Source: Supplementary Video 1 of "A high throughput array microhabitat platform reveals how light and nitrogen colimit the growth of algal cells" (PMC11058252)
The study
The authors built an agarose-gel microfluidic device to study how light intensity and nitrogen (ammonium) supply affect growth of the green alga Chlamydomonas reinhardtii, wild-type strain CC-125, in small chambers.

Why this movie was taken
It records one dual-gradient experiment. Nitrogen-starved cells were seeded at random, usually 1 to 6 per chamber, into an 8 × 8 array of microhabitats, each 100 µm wide and deep; cells can swim within a chamber. Side channels flank the array. Light varies along x (about 0.1 to 45 µmol per m² per s) and nitrogen along y (channels at 35.3 and 5.3 µM). In the paper's figure the upper right has most light and nitrogen; the movie is probably oriented the same way, but this is not stated. Grey levels are algal fluorescence (488 nm excitation), used as a measure of cell number; display contrast was adjusted. One image every 4 h over 7 days (0-164 h); usable frames start at 20 h. The clock is printed; scale bar 100 µm.

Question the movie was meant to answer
How does the algal population in each microhabitat change over time, and does this depend on position in the array?

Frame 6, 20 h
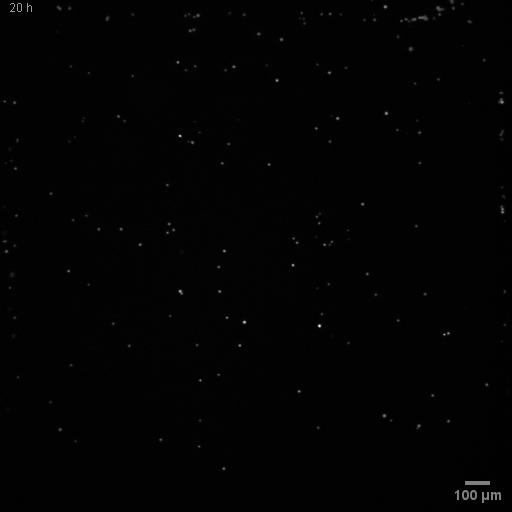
Each chamber holds a tiny founder population of Chlamydomonas, a single-celled green alga that swims with two flagella and fixes carbon in one large chloroplast. The agarose confines the cells but lets ammonium diffuse through, so neighbouring populations differ in nitrogen supply as well as light. Light provides ATP, reductant and fixed carbon, but the authors' medium also contains some acetate, which the cells can use, so dim chambers are not without carbon; in other work, light plus acetate supports far faster growth than either alone (PMC12846818). Ammonium is built into amino acids, nucleotides and chlorophyll, so crossing the two gradients tests where each one limits. Chlamydomonas typically grows through a long G1 and then divides by multiple fission, releasing two, four or more daughters, so numbers can rise in steps. The signal is probably mainly chlorophyll autofluorescence, so it can also change with pigment per cell.

At 20 h most chambers still hold the one to four cells present since 0 h, but the sixth chamber of the fourth row has gone from three to about nine points since 16 h, so the first founders have already divided. The rest are probably still in a lag: elsewhere, starved Chlamydomonas takes about a day after nitrogen returns to restore its chlorophyll (PMC4320484). Cell density shows no clear trend along either axis; the denser line near the upper right edge may be uneven loading.

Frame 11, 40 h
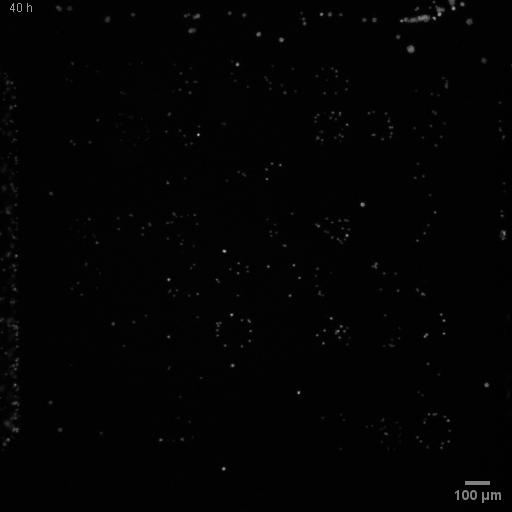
The starved cells have resumed dividing, and many chambers now hold small swimming populations. About eleven chambers gain cells by 24 h, one toward the upper right going from about four to about ten, and the number of points in all chambers roughly triples from about 97 at 20 h to 270 at 40 h. Such abrupt rises fit multiple fission, fuelled by renewed ammonium uptake and photosynthesis, though no single division is resolved.

Daughters change position between images and often line the walls, forming rings in the fullest chambers; swimming Chlamydomonas in small arenas is known to keep close to the boundary (PMC9683786). Cells outside the chambers instead stay put and become larger, brighter spots, probably because trapped daughters cannot disperse. Not every founder recovers: in the first chamber of the seventh row, a single motionless cell fades almost to background by 40 h without dividing, so it has probably died or lost its chlorophyll.

Growth is uneven: some of the fullest chambers lie on the right, but sparse ones sit beside them, so founder number and division timing may still mask the gradients. The left side channel fills about fourfold between 28 and 40 h, perhaps partly by cells arriving.

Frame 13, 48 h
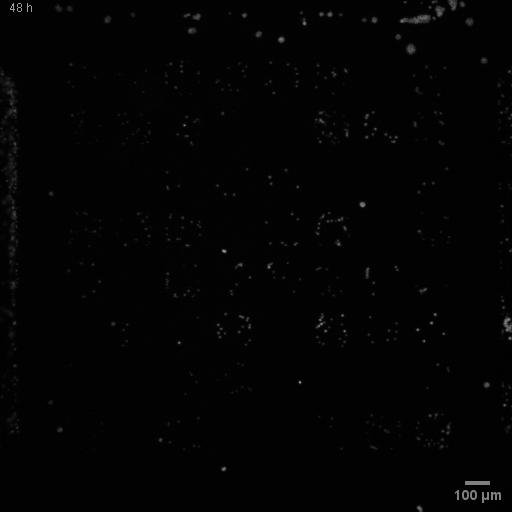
The populations go on dividing, and a few chambers now show what looks like multiple fission. In the far-right chamber of the fourth row, about four bright cells persist until 44 h and are replaced by about eight mostly dimmer points at 48 h. In the seventh row, one bright cell likewise gives way to several faint ones. Small daughters with a share of the mother's chloroplast would look like this, although cells out of focus would also dim. Several top-row chambers gain cells too, while others barely change, as expected if division is not synchronised.

Chambers that lacked cells remain empty, so no cells have yet been seen to cross the agarose between chambers. Some right-hand populations form compact clumps, perhaps daughters that have not yet dispersed or swimmers packed at a wall. Both flanks of the array are growing, so no gradient effect is clear yet.

In the left side channel, cells thin out in the lower half and pack the upper half by 48 h, probably by swimming (phototaxis or chemotaxis) or flow rather than growth alone.

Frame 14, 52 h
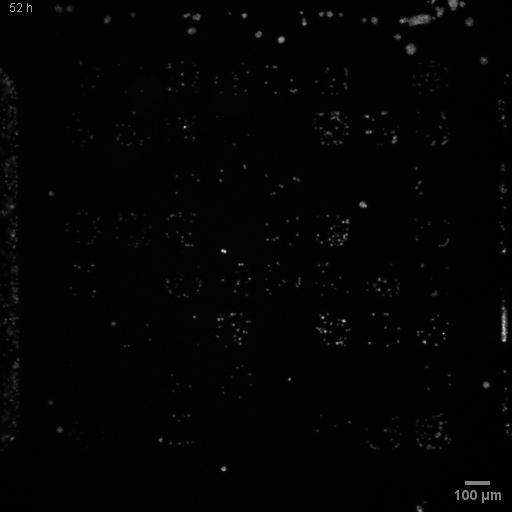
The dividing populations are still filling their chambers, and several on the right gain cells in this 4 h step. The seventh chamber of the fifth row goes from a few cells and a short streak to about fifteen or more points, and the top right chamber now holds many small, dim ones, as expected if mothers split their chloroplast among daughters. Two cells trapped in the agarose also go from rounded spots to lobed or paired ones, probably dividing in place.

Some of the compact clumps I read as undispersed daughters may instead be swimmers blurred during exposure: the far-right chamber of the fourth row now shows a thin arc curving near its wall.

Cells in the left side channel spread back along its length, favouring swimming or flow over local growth. On the right, a cluster becomes a dense band, probably mainly by gathering. The fullest chambers lean toward the presumed brighter side, but neighbours still differ too much to call it a light effect.

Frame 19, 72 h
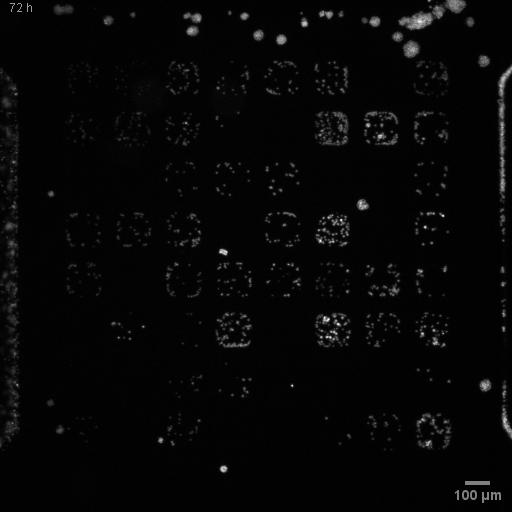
The populations pass through another round of division, and then the new cells grow. In the seventh chamber of the sixth row, a few bright cells persist to 56 h and are replaced by many faint ones at 60 h, which brighten by 72 h. This fits multiple fission followed by G1, as daughters rebuild chloroplast and chlorophyll. The sixth chamber of the fourth row likewise gains points until about 64 h, then brightens mostly per cell. Signal therefore does not track number alone, but the dip at 56 h and the rise of about 1.6-fold from 68 to 72 h are shared by most chambers, the channel and the trapped colonies, so part of this brightening is probably an imaging effect.

Crowded swimmers now outline many chamber walls. In the right side channel, the dense band disperses by 56 h while cells line the upper end, again too fast for growth.

Cell numbers have risen about eight- to tenfold per founder on both sides of the array, but left-hand cells are roughly half as bright as right-hand ones. They may be smaller or carry less chlorophyll because low light limits carbon fixation; uneven excitation could look similar. The far-right chamber of the seventh row stays sparse beside crowded neighbours, so position alone does not set growth, and no nitrogen trend is clear.

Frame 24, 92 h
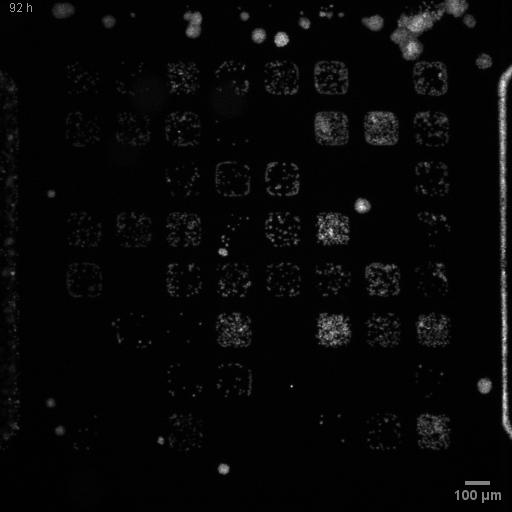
The populations divide again, and the fuller chambers become crowded with smaller, dimmer cells. In the far-right chamber of the sixth row, separate bright cells at 76 h give way to many faint ones at 80 h; its left neighbour does the same between 80 and 84 h. These staggered steps fit multiple fission in partly synchronised lineages, probably because each began from few founders.

The fourth chamber of the fourth row, empty until 76 h, holds about four cells at 80 h and about ten by 92 h. The first appear beside and above the trapped colony at its edge, so daughters probably escaped into it, and the agarose does not hold every lineage in place. A large colony above the array likewise sheds scattered cells, and neighbouring colonies there begin to merge.

Cells pack the right channel from its lower end by 84 h and stay, probably arrival plus growth. The densest chambers lie centre-right, and right-half populations gain more signal over these 20 h (typically 1.5-fold against 1.25-fold on the left), strengthening the case for light limitation on the left. The crowded bottom-right chamber argues against a simple nitrogen trend, although it began with about three founders.

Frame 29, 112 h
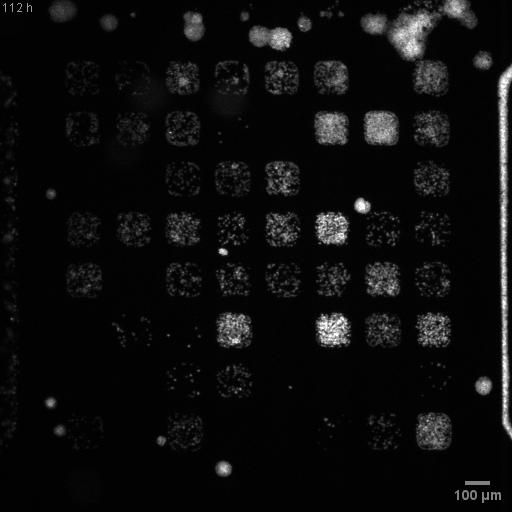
The populations keep dividing, and the fullest are becoming so dense that single cells blur together. In the second row, the sixth and seventh chambers go from grainy to almost evenly filled, and the sixth chambers of the fourth and sixth rows brighten gradually, as expected once divisions in a large lineage drift out of step.

The seventh chamber of the fourth row, empty at 92 h, holds scattered faint cells by 96 h and a well-spread population by 112 h. Many arrive at once beside a trapped colony at its corner, so this is probably a second escape of daughters rather than growth from one founder.

Wall rings in the third row give way to filled interiors, though the fifth chamber re-forms its ring at 104–108 h, so swimmers are redistributing as well as multiplying.

Left-hand populations gain cells but stay dim, supporting light limitation. The far-right column does not lead, however, and a few chambers remain at a handful of cells, so founder history still matters.

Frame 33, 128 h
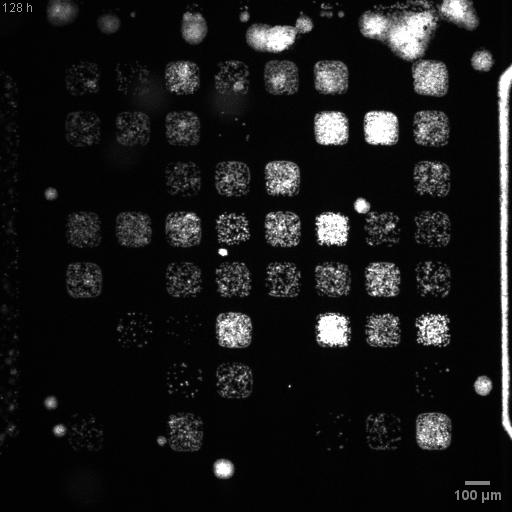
The populations are still growing, with no clear plateau, and sparse chambers show most plainly that division continues. In the third chamber of the sixth row, a few bright cells at 112 h have been replaced by many faint ones by 128 h, as in multiple fission. The late-colonised fourth chamber of the fourth row also becomes crowded, and the fifth of the third row fills in.

Signal dips at 124 h and jumps at 128 h in chambers, trapped colonies and channel alike, so part of that jump is probably an imaging effect; the brightest chambers may now be clipped.

Dense patches shift within the fifth chamber of the top row, too fast for local growth, so swimmers are probably gathering. Above the array, neighbouring trapped colonies enlarge and merge.

Left-hand populations fill more evenly yet stay dim. Low light usually raises chlorophyll per cell, so smaller cells or weaker excitation may explain this. The brightest chambers remain centre-right, without a clear nitrogen trend.

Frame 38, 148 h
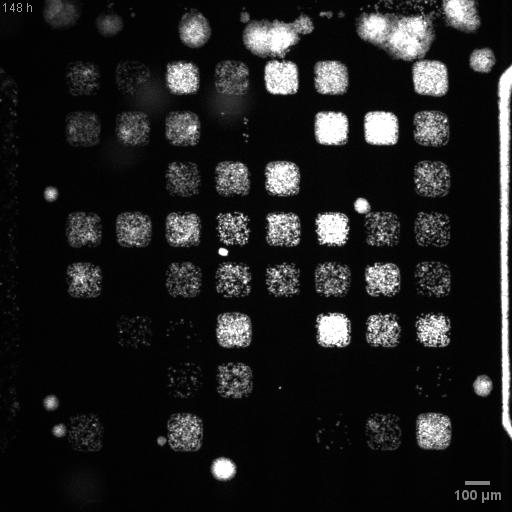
The populations are diverging, and left-hand ones now gain faster than right-hand ones. The typical left-half chamber gains about 1.8-fold in signal over these 20 h, against about 1.2-fold in right-half chambers whose signal is not clipped. A shared dip at 132–136 h scales both sides, so the contrast is probably real growth or pigment change. Low light thus slows growth rather than stopping it, perhaps with help from acetate in the medium. Right-hand populations may be running short of ammonium or acetate, or shading one another, but none of these is shown.

The fifth chamber of the top row climbs almost threefold to near saturation, mostly after 136 h, when a trail of cells first joins it to the merged colony just above. Escaping daughters are probably entering and adding to its own divisions. The third and fourth chambers of that row also fill in, and isolated trapped colonies enlarge.

In the third chamber of the seventh row, bright cells give way to more numerous faint ones, as in multiple fission. The fourth chamber of the second row also slowly gains cells, from about eight to about thirteen. Far-right chambers in the fourth and fifth rows gain about 1.4- and 1.1-fold, within the range of their right-hand neighbours, so they are slowing with that side rather than stalling alone.

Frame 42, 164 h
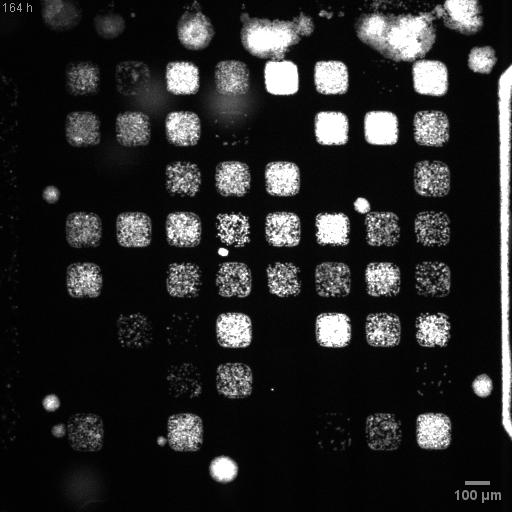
By the last frame the left-hand populations are still growing slowly, most right-hand ones show no net gain since 152 h, and a new one is being founded. Signal falls everywhere at 156 h, trapped colonies included, and recovers by 164 h, so that swing is probably imaging. Between the comparable peaks at 152 and 164 h, the typical left-half chamber still rises about 1.15-fold, with the third chambers of the second and third rows gaining 1.25- to 1.4-fold, while unclipped right-half chambers stay level. Far-right chambers in the fourth and fifth rows fit this pattern. Nutrient depletion or loss of chlorophyll per cell could flatten the right; neither is shown.

Faint cells appear by 160 h in the previously empty seventh chamber of the top row, just below the large merged colony, and number about thirteen by 164 h, probably a third escape of daughters. In the sixth bottom-row chamber, brighter cells give way to more, dimmer ones that stay dim after the recovery, as after multiple fission. The second row's fourth chamber continues to gain points. In contrast, the founder in the fifth chamber of the seventh row is still one bright cell, apparently arrested in division.

The dim left supports light limitation, but differing founder numbers, late arrivals and clipped signal blur position effects; no nitrogen trend is clear.

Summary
Starved Chlamydomonas resumed growth behind agarose walls, which let nutrients through but only largely confined the cells. At 20 h most chambers held one to four founders, and one population had already divided. Division spread from 24 h, and most founded chambers held small swimming populations by 48 h. A few founders failed: one faded by about 40 h, and another was still a single bright cell at 164 h. Between about 44 and 92 h, some chambers swapped a few bright cells for many dim ones that later brightened. This fits multiple fission followed by regrowth of the chloroplast, although no single division was resolved and some brightness steps were shared across the field. Swimmers outlined many walls until crowding filled the interiors, mostly between 92 and 128 h.

Cells trapped in the agarose grew into compact colonies, whose daughters probably seeded previously empty chambers from about 80, 96 and 160 h. From 136 h one colony also joined the fifth chamber of the top row, which then filled rapidly. After about 128 h right-hand populations slowed more than left-hand ones. The signal is probably mainly chlorophyll, so it follows pigment as well as cell number.

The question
The movie answers it partly. It clearly shows growth over time: sparse founders at 20 h, growing groups at 48 h, crowded chambers at 92 h and some near-saturated ones at 128 and 164 h.

Position along the light axis probably matters, and its effect changes with time. Between 56 and 96 h right-half populations grow faster (about 1.6 signal doublings per day against 1.25), and at 92 h signal is highest in the centre-right columns. At 72 h, cell numbers per founder are similar on both sides, but left-hand cells are dimmer, so part of the gap is signal per cell. Between 128 and 164 h the order reverses (about 0.55 on the right against 0.95 on the left, clipped chambers excluded). Growth continues on the left despite very low light, perhaps helped by the acetate in the medium.

Nitrogen is unresolved. Allowing for column and founder number, lower rows end somewhat sparser, but that lean fades when a few stalled, mostly single-founder populations are left out. Founder number is a strong predictor of final signal. Late colonisation, clipping, shared brightness swings and the assumed orientation limit the comparison; founder-matched cell counts would be needed.

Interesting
First, trapped colonies seem to seed empty chambers and boost the fifth in the top row, where a trail of cells bridges the gap. Daughters may escape through gaps where the gel meets the chamber. I am fairly confident of colonisation, but not of the route. Distinctly labelled strains, imaged every few minutes, would show it.

Second, the left channel packs with cells by 44 h, stays full until about 100 h and is nearly empty at 164 h, while the right channel fills and stays full. Cells may leave by phototaxis, be flushed out, or bleach or die in low light. The contrast is clear, but its cause is not. Cell tracking, flow tracers, viability staining and a phototaxis mutant would separate these.

Third, right-hand populations slow after 128 h even when compared with left-hand ones of similar signal (about 0.5 against 0.9 doublings per day), so crowding within a chamber is unlikely to be the whole explanation. The full right channel and large colonies may deplete ammonium or acetate nearby, or cells may lose chlorophyll. Light stress seems less likely, since this alga is routinely grown at 100 µmol per m² per s or more (PMC9028354). Confidence in the cause is low. Adding ammonium or acetate, measuring Fv/Fm (photosystem II efficiency) and counting cells directly, with matched founders, would test this.

